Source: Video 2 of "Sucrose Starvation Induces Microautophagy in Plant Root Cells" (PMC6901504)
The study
The authors starve Arabidopsis root cells and tobacco BY-2 cells of sucrose and add E-64d, an inhibitor of papain-family proteases. Vesicles labelled by the membrane dye FM4-64 accumulate under these conditions ("E-64d vesicles"); the authors ask where they come from and whether autophagy genes matter.

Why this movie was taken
To follow single vesicles over time in a living root cell. The Arabidopsis seedling expresses Venus-VAM3 (green), a fluorescent syntaxin located at the tonoplast (vacuolar membrane) and occasionally at prevacuolar/late endosomal compartments. The tonoplast was pre-stained with FM4-64 (magenta) and excess dye washed out; the cell was then starved with E-64d for 6 h. White in the overlay means both signals. Single confocal view, merged channels; the printed clock runs from 0 to 60 sec over 61 frames (about 1 s per frame), with playback at 10X speed. A white arrow is drawn by the authors. No scale bar is visible in the frames supplied. Identification rests on file number, colours and arrow; the GFP-ATG8a movies use similar colours.

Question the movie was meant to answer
How do FM4-64-labelled structures and the Venus-VAM3 signal behave, relative to each other and to the tonoplast, over one minute?

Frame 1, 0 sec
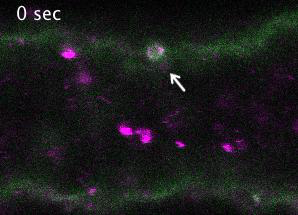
This Arabidopsis root cell is dominated by a central vacuole, whose membrane, the tonoplast, presses a thin layer of cytoplasm against the cell wall. Venus-VAM3 marks a tonoplast syntaxin, a SNARE that helps prevacuolar compartments fuse with the vacuole. FM4-64, taken up earlier by endocytosis, reports where that pre-stained membrane has gone. In starved plant cells, autophagy normally carries cytoplasm into the vacuole for digestion; E-64d blocks papain-family proteases, so poorly digested material can persist. The movie asks whether FM4-64 vesicles arise from, or exchange membrane with, the tonoplast.

After 6 h of starvation, the two markers are largely separated. VAM3 forms diffuse bands along both sides of the cell, as expected for tonoplast seen partly obliquely, while the strongest FM4-64 signal sits in compact bodies, several of them between the bands with little detectable VAM3. These are probably E-64d vesicles within the vacuole, although one optical plane cannot exclude cytoplasmic strands. One rounded body at the tonoplast, near the arrow, carries both markers, with FM4-64 concentrated on one side. It could be tonoplast folding inward, a late endosome docked there, or an autophagic structure; a still frame cannot tell which, or show direction.

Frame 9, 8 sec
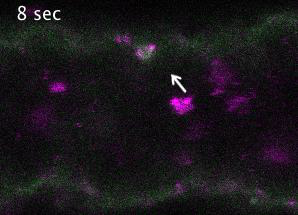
The strongest FM4-64 bodies behave like loose particles in the vacuolar sap. Between the tonoplast bands they change position and focus within a second or so, with no shared direction. This looks like Brownian tumbling, well known for undigested autophagic bodies, and makes cytoplasmic strands, where streaming would carry cargo along tracks, less likely. They still show no clear VAM3, so they are probably not bounded by VAM3-rich tonoplast. Individual bodies move too far between frames to be tracked reliably.

The body carrying both markers is much more confined: it stays at the tonoplast, drifting along it by only about half its diameter, which suggests attachment or trapping in thin cytoplasm. Its FM4-64 is not a fixed cap: the bright patch fades by 1 sec, a small punctum lies beside it from about 3 to 5 sec, and two patches flank the VAM3 signal at 8 sec. The body may be rotating, or FM4-64 vesicles may be jostling against or inside it; no fusion or release is evident.

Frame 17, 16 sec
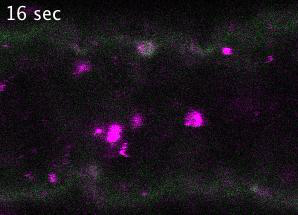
The structures carrying both markers keep to the vacuole's edge while the FM4-64-only bodies keep tumbling through the sap, so the two probably occupy different compartments. The rounded VAM3 body ends these 8 seconds almost where it began. A smaller double-labelled spot on the opposite tonoplast does not travel along the membrane, but shifts by about its own diameter toward the sap, partly as the membrane there bends. Both are probably attached to the tonoplast or held in cortical cytoplasm.

The opposite tonoplast also folds: at 10 sec it rises to a sharp point with both markers bright at the tip, and from 11 to 16 sec a compact or hazy VAM3 patch stands off the membrane there. It may be an infolding or the foot of a cytoplasmic strand leaving the plane.

From 9 to 13 sec an FM4-64 punctum stays on the wall-facing side of the rounded body. That persistence makes continuous fast rotation less likely than I suggested and favours a docked or trapped vesicle. By 15 sec it is no longer distinct, so it may have left focus, detached or merged.

Free bodies gather in a loose group at 16 sec without visibly gaining VAM3, probably by chance.

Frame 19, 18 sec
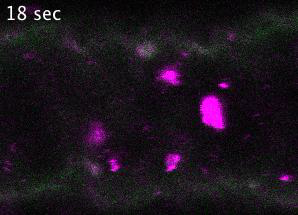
The FM4-64 bodies in the vacuolar sap are not stuck together: the loose group seen at 16 sec rearranges by 17 sec and has come apart by 18 sec, its members separating without a common direction. This supports chance crowding of free particles over tethering or clustering before fusion.

A large, intensely FM4-64-labelled body now occupies the vacuole interior, where only a blurred body lay a second earlier. It has probably tumbled into the optical plane; growth or fusion that fast is unlikely, and no merger is visible. Even in sharp focus it shows no clear VAM3, strengthening the view that its membrane is not VAM3-rich tonoplast, although weak VAM3 could be hidden under such strong FM4-64.

The rounded VAM3 body and the double-labelled spot on the opposite side hold their places. FM4-64 over the rounded body rises at 17 sec and fades again by 18 sec, more like a vesicle passing through focus than lasting membrane transfer.

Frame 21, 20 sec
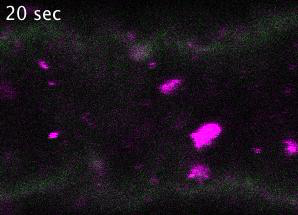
The largest FM4-64 body is the first vacuolar particle that can be followed with some confidence, because it moves less than its own length each second. It swings from lying across the cell to lying obliquely and shifts toward one tonoplast. Smaller bodies around it appear, vanish or jump, as expected if bulk slows diffusion in the same sap. Two steps the same way are too few to separate chance from a slow current.

Its outline shows a notch at 19 sec and blunt corners at 20 sec, so it may be an irregular aggregate or a lobed body seen from changing angles. No fragment is seen leaving it, and it still shows no clear VAM3.

The rounded VAM3 body creeps slightly along the tonoplast. A faint FM4-64 punctum is again visible on its wall-facing side at 19 and 20 sec, and shifts with it. This favours a companion vesicle that drifts out of focus over the earlier idea of merging, although a newcomer is possible.

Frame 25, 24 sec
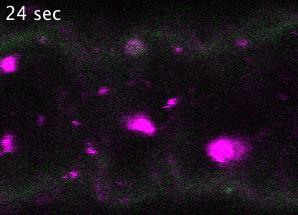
The large FM4-64 bodies touch and part without fusing. At 21 sec the largest lies against a dimmer body carrying a bright spot, and by 22 sec a clear gap separates them. The dimmer body probably is a composite: its spot lies on opposite sides at 21 and 23 sec, as expected if it tumbles. The largest body moves toward one tonoplast at 21 sec and back at 22 sec, which weakens the idea of a slow current and favours diffusion. A second large body enters focus at 22 sec; neither shows clear VAM3.

At the vacuole's edge, the small VAM3 spot on the opposite tonoplast, probably the one that had not travelled along the membrane since the start, now runs along it by about two of its own diameters between 21 and 24 sec, in one direction and with little FM4-64. It is therefore probably not anchored: a prevacuolar compartment carried in streaming cortical cytoplasm would move this way. The rounded double-labelled body slides by about a third of its diameter while its companion punctum is no longer distinct; its VAM3 persists, with no visible release into the vacuole.

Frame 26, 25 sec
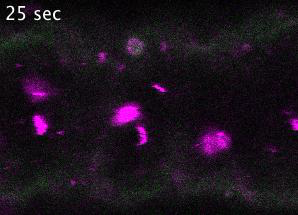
The large FM4-64 bodies keep diffusing through the vacuolar sap, and one now shows what may be internal structure. As its intense signal weakens at 25 sec, two unequal, grainy lobes appear where it looked almost uniform, so it may be a cluster or a body with patchy membrane content. Tilting or leaving focus probably explains the dimming, since a drop within one second is too fast to read as digestion.

Both large bodies shift the same way by less than their own length, so a local current remains possible, but one shared step is weak evidence. A curved FM4-64 sliver appears almost touching one of them. It could be a cup-shaped or flattened body seen edge-on, but movement during the line scan can also bend or thin a particle. Arrival from another plane is likelier than budding, which is not seen.

The rounded VAM3 body holds its place at the tonoplast, with FM4-64 spread over it. The VAM3 spot opposite is fainter but still traceable close to its position at 24 sec, so its run along the membrane has slowed or paused, as stop-and-go transport in cortical cytoplasm would look.

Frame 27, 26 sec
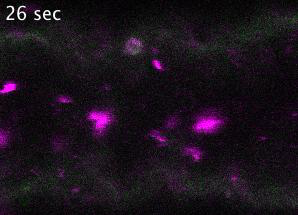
The FM4-64 bodies keep tumbling separately through the vacuolar sap, and the apparent loss of signal in one large body looks reversible. At 26 sec an intense body lies about one body length from where the grainy, two-lobed one was. If it is the same body, its brightness has returned within a second, which supports tilting or refocusing over digestion.

The other large body probably turned as it moved: its smooth oval is replaced by a notched, three-cornered outline, more like an irregular aggregate than a single round vesicle. The two bodies shift along clearly different paths, which weakens the shared current I raised. The curved sliver no longer lies against its neighbour, so their contact was probably chance, though its identity among the nearby fragments is lost.

The rounded VAM3 body stays at the tonoplast. A small elongated FM4-64 body now lies close to that membrane but shows no VAM3, and no docking is evident.

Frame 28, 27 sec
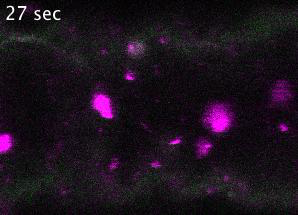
The large FM4-64 bodies keep turning in the vacuolar sap, and their outlines change too fast to be true remodelling. The three-cornered body becomes a brighter, smooth oval with one tapered end as it shifts toward the tonoplast that carries the rounded VAM3 body. My reading of an irregular aggregate was therefore too firm: tilting, focus or movement during the scan could have made the notch, though its very strong signal may now hide lobes. The other large body looks rounder, with FM4-64 concentrated on one side, as if turned or partly out of focus.

A smaller body beside it makes nearly the same step, so the two may share local fluid motion or be loosely attached; one step cannot separate these from chance.

At the tonoplast, the rounded VAM3 body stays within about a quarter of its diameter while FM4-64 changes from diffuse to a patch on one side, as seen earlier. The elongated body near that membrane is gone from its spot; a similar one lies farther into the vacuole, so brief passage is likelier than docking.

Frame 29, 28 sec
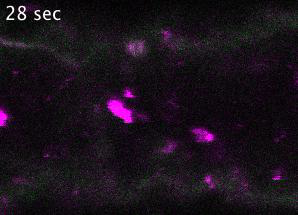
The FM4-64 bodies continue to diffuse independently through the vacuolar sap. The intense oval shifts by about half its length, mostly along the cell and only slightly away from the tonoplast, keeping its oblique tilt but looking longer and slightly stepped in outline, as a small rotation or movement during the scan could produce. The body at the cell's far end shifts in a clearly different direction, mainly across the cell, which again argues against one shared current.

The diffuse large body and its smaller neighbour are no longer seen as a pair. Only one compact body with a bright end lies nearby, and it could be either of them, so the loose attachment I suggested has no further support. Loss of focus is likelier than fusion, which is not seen.

A small FM4-64 body, probably the one last seen between tonoplast and oval, now lies beside the oval with a dark gap between them. At the tonoplast, the rounded VAM3 body holds its place while its one-sided FM4-64 patch gives way to signal on both flanks, with VAM3 divided in the same way. That fits a membrane shell seen in section better than a vesicle fixed to one side.

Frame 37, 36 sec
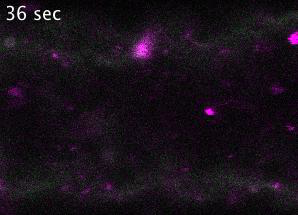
The tonoplast probably forms spherical or folded structures at its edge. At the membrane opposite the rounded VAM3 body, a hazy VAM3 patch inside the vacuole at 29 sec sinks steadily toward the tonoplast band. It is a compact double-labelled cap at 31 sec, a small ring with a dark centre at 32 and 33 sec, an arch open toward the wall at 34 and 35 sec, and indistinct by 36 sec. Both markers lie in its rim, as expected for tonoplast-derived membrane. An infolding flattening back, a vesicle joining the tonoplast or simple loss of focus would all fit. Bulbs, spherical infoldings of the tonoplast, are known from other work, including with tagged VAM3/SYP22 [PMC4411111].

The rounded VAM3 body stays put and also shows a dim centre, clearest at 32 sec, so it too is probably a membrane-bounded sphere. Its FM4-64 about doubles at 36 sec and extends wallward while VAM3 does not rise, probably from an overlapping vesicle; transfer is unproven. The large sap bodies leave view without visible fusion.

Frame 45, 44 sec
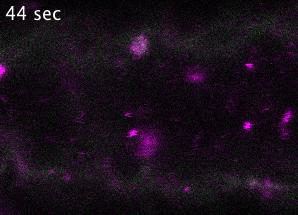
The rounded VAM3 body keeps its own membrane while FM4-64 vesicles come and go around it. Its FM4-64 surge is gone by 37 sec, so an overlapping vesicle explains that surge better than lasting transfer. At 38 sec an intense, curved FM4-64 body lies against its sap-facing side, touching or overlapping it, and is gone by 39 sec. From 39 to 44 sec the rounded body then carries about a third more FM4-64 than before 36 sec. The tonoplast opposite shows no such rise, and the body's VAM3 fades only about as fast as that membrane's, as bleaching would cause. It may have gained dyed membrane, or an FM4-64 vesicle may lie over or inside it; transfer is not seen.

From 39 to 43 sec the body is a double-labelled disc held at the tonoplast. Another intense FM4-64 body about two diameters away at 40 sec leaves it unchanged.

New bodies keep diffusing into view in the sap, still without clear VAM3. One at 41 sec has three bright lobes, and a similar bent one lies nearby at 43 sec. If they are the same, some E-64d vesicles are probably clusters that tumble as a unit.

On the opposite tonoplast, a faint arc at 43 sec could be a fold or small bulge, barely traceable at 44 sec.

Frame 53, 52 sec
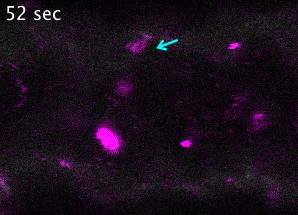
The double-labelled body that had held at the tonoplast since the start now separates its two markers, perhaps releasing an FM4-64 vesicle into the vacuole. At 47 and 48 sec both markers form a rim around a dark centre, supporting a membrane-bound sphere, and at 48 sec a short FM4-64 extension points toward the sap. At 49 sec VAM3 is reduced to a crescent on the wall-facing side. By 50 sec the sphere is replaced by a small double-labelled spot at the tonoplast adjoining a larger FM4-64 body with no clear VAM3. A gap parts them at 51 sec, but at 52 sec the body is back, elongated and almost touching the spot, so escape is not established.

The spot holds only roughly a quarter of the sphere's VAM3, and the loss takes about 3 seconds, far too fast for the slow bleaching seen elsewhere. A late endosome or autophagic compartment could have fused with the tonoplast, letting VAM3 spread into that membrane while an inner vesicle emerged. Alternatively, infolded tonoplast may have pinched off and left VAM3 behind, or the sphere may have drifted out of focus beside an unrelated vesicle. My earlier preference for an external companion is now weaker: some FM4-64 patches may have been inside.

An intense FM4-64 body without clear VAM3 tumbles through the sap, probably unrelated.

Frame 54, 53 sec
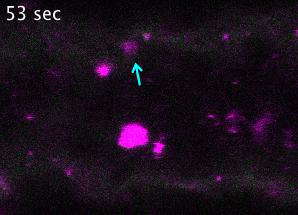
The FM4-64 body beside the tonoplast parts again from the VAM3-containing spot, as it did briefly at 51 sec, which strengthens the case for separation but does not prove release. The two were almost touching at 52 sec; at 53 sec a dark gap lies between them, because the body has moved by about half its diameter along the tonoplast, while the spot has stayed in place. Since the split at 50 sec the body has travelled more than its own diameter along the membrane. It also changes from elongated to round and still shows no clear VAM3. Tension on a membrane neck relaxing after scission could do this, but so could tumbling, and no neck is resolved. The body remains within the hazy tonoplast zone, so it may still be in cortical cytoplasm rather than free in the sap. The authors' arrow, which has followed it since 50 sec, shows their interest, not its origin.

In the sap, the large FM4-64 body turns from an oblique oval to a broad, blunt profile, with a smaller body close beside it. Given earlier passing contacts, this is probably another chance encounter.

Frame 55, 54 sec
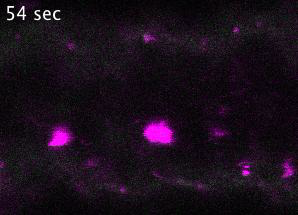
The FM4-64 body that separated from the VAM3 spot is no longer distinct at the tonoplast, either because it has escaped into the sap or because it has left the plane of focus. The spot itself hardly moves and keeps both markers, as expected for a membrane remnant or attached compartment. Sudden disappearance within a second is how the free sap bodies behave, so this fits release into the vacuole. Slipping out of focus within cortical cytoplasm fits too, especially as the body had been sliding along the membrane rather than away from it, and no nearby body can be confidently matched to it. The pinching-off or fusion step therefore remains inferred.

In the sap, the large FM4-64 body shifts along the cell by nearly its own length, and the smaller body beside it is gone, with no fusion visible, which supports a chance encounter. Another intense body with a pointed end appears toward one end of the cell, probably from another plane. Neither shows clear VAM3.

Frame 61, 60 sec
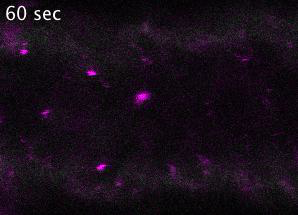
The tonoplast does not rebuild its double-labelled sphere before the movie ends, which makes loss of that structure likelier than brief defocus. Its small VAM3-containing remnant holds its place until 58 sec. It then shifts slightly wallward, and by 60 sec its FM4-64 has fallen by about half while its VAM3 is little changed, so it is not simply leaving focus and may be joining the tonoplast or losing an overlapping vesicle. At 55 sec a faint, blurred FM4-64 body lies at the tonoplast about one body diameter beyond where the separated body was last seen. If it is the same one, that body was still sliding along the membrane; the match is weak, so release into the vacuole remains plausible but unproven.

In the sap, FM4-64 bodies keep diffusing. The large one turns oblique at 55 sec, shows a concave side at 56 sec, and leaves only a faint haze by 57 sec. That haze suggests it moved out of the plane rather than burst or was digested. Several small bodies gather near one end of the cell at 59 sec and are more scattered at 60 sec, probably by chance.

Over the minute, free bodies never gain clear VAM3. If any derive from tonoplast, they probably exclude or lose VAM3, or carry too little to detect.

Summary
A thin cytoplasmic layer surrounds the root cell's vacuole. Venus-VAM3 marks the tonoplast in bands along both sides, while FM4-64 is strongest in compact bodies that are probably E-64d vesicles. In other plant cells, autophagy delivers cytoplasm to the vacuole during starvation; blocked proteases would let such material persist, though autophagy itself is not shown here. Throughout the minute, FM4-64 bodies tumble independently in the sap, as expected for diffusion. They crowd at 16 sec, disperse by 18 sec, and touch and part at 21–22 sec without visible fusion.

A double-labelled body instead stays at the tonoplast, sliding only slightly. FM4-64 patches come and go on it; after an intense FM4-64 body touches or overlaps it at 38 sec, its own FM4-64 stays about a third higher. At 47–48 sec both markers form its rim. At 49 sec VAM3 shrinks to a wall-facing crescent, and by 50 sec a small VAM3-containing spot adjoins a separate FM4-64 body. A gap parts them at 51 and again at 53 sec, and the FM4-64 body is no longer distinct there at 54 sec. By 60 sec the spot has lost about half its FM4-64 but little VAM3. A smaller VAM3 spot opposite, which had not travelled along the membrane for 20 seconds, runs along it at 21–24 sec.

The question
The movie answers partly. It shows clearly that FM4-64 bodies in the sap are mobile and lack detectable VAM3 (20 and 27 sec), whereas structures carrying both markers stay near the tonoplast (0, 27 and 44 sec). The sequence at 47–54 sec suggests that a double-labelled sphere yields an FM4-64 body with no clear VAM3; the authors' caption calls this release of an E-64d vesicle from the tonoplast. Inward pinching of tonoplast, or fusion of an endosome or autophagic compartment that releases an inner vesicle, could explain it. Neck, scission, fusion and release are not resolved, and a single plane permits chance overlap or defocus; a faint body at 55 sec may be the released one still at the membrane. VAM3 signal weakens slowly across the cell, probably by bleaching, but the sphere loses most of its VAM3 within about 3 seconds, too fast for bleaching. In the authors' companion movie of atg5-1 root cells, small FM4-64 bodies also move in the vacuole, so ATG5-dependent autophagy is probably not needed for all of them.

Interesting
1. Free bodies carry far more FM4-64 than the pre-stained tonoplast (20 and 27 sec). They may contain stacked membranes, exclude VAM3 or concentrate dye from another source. The contrast is clear, its cause uncertain. Correlative electron microscopy and a second tonoplast marker, with FM4-64 and marker intensities measured separately, could test this.

2. The opposite tonoplast shows a pointed fold with both markers at its tip (10 sec) and later a transient double-labelled ring (32–33 sec), then an arch (34–35 sec) that is indistinct by 36 sec. These may be reversible infoldings like the tonoplast bulbs known from other work [PMC4411111], so not every fold need yield a vesicle. Confidence is low to moderate. Fast volumetric imaging with a luminal vacuole dye would show whether the interior is cytoplasm or sap.

3. Some sap bodies look lobed or composite (20, 25 and 41 sec). They may be aggregates of undigested membrane or bodies with several compartments. A jointed FM4-64 body that changes from a rod to a V in the companion atg7-2 movie supports clusters. Confidence is low to moderate, because tilt and scan motion alter shape. Super-resolution imaging after fixation, or electron tomography, could distinguish them; E-64d washout would test whether they shrink when proteolysis resumes.

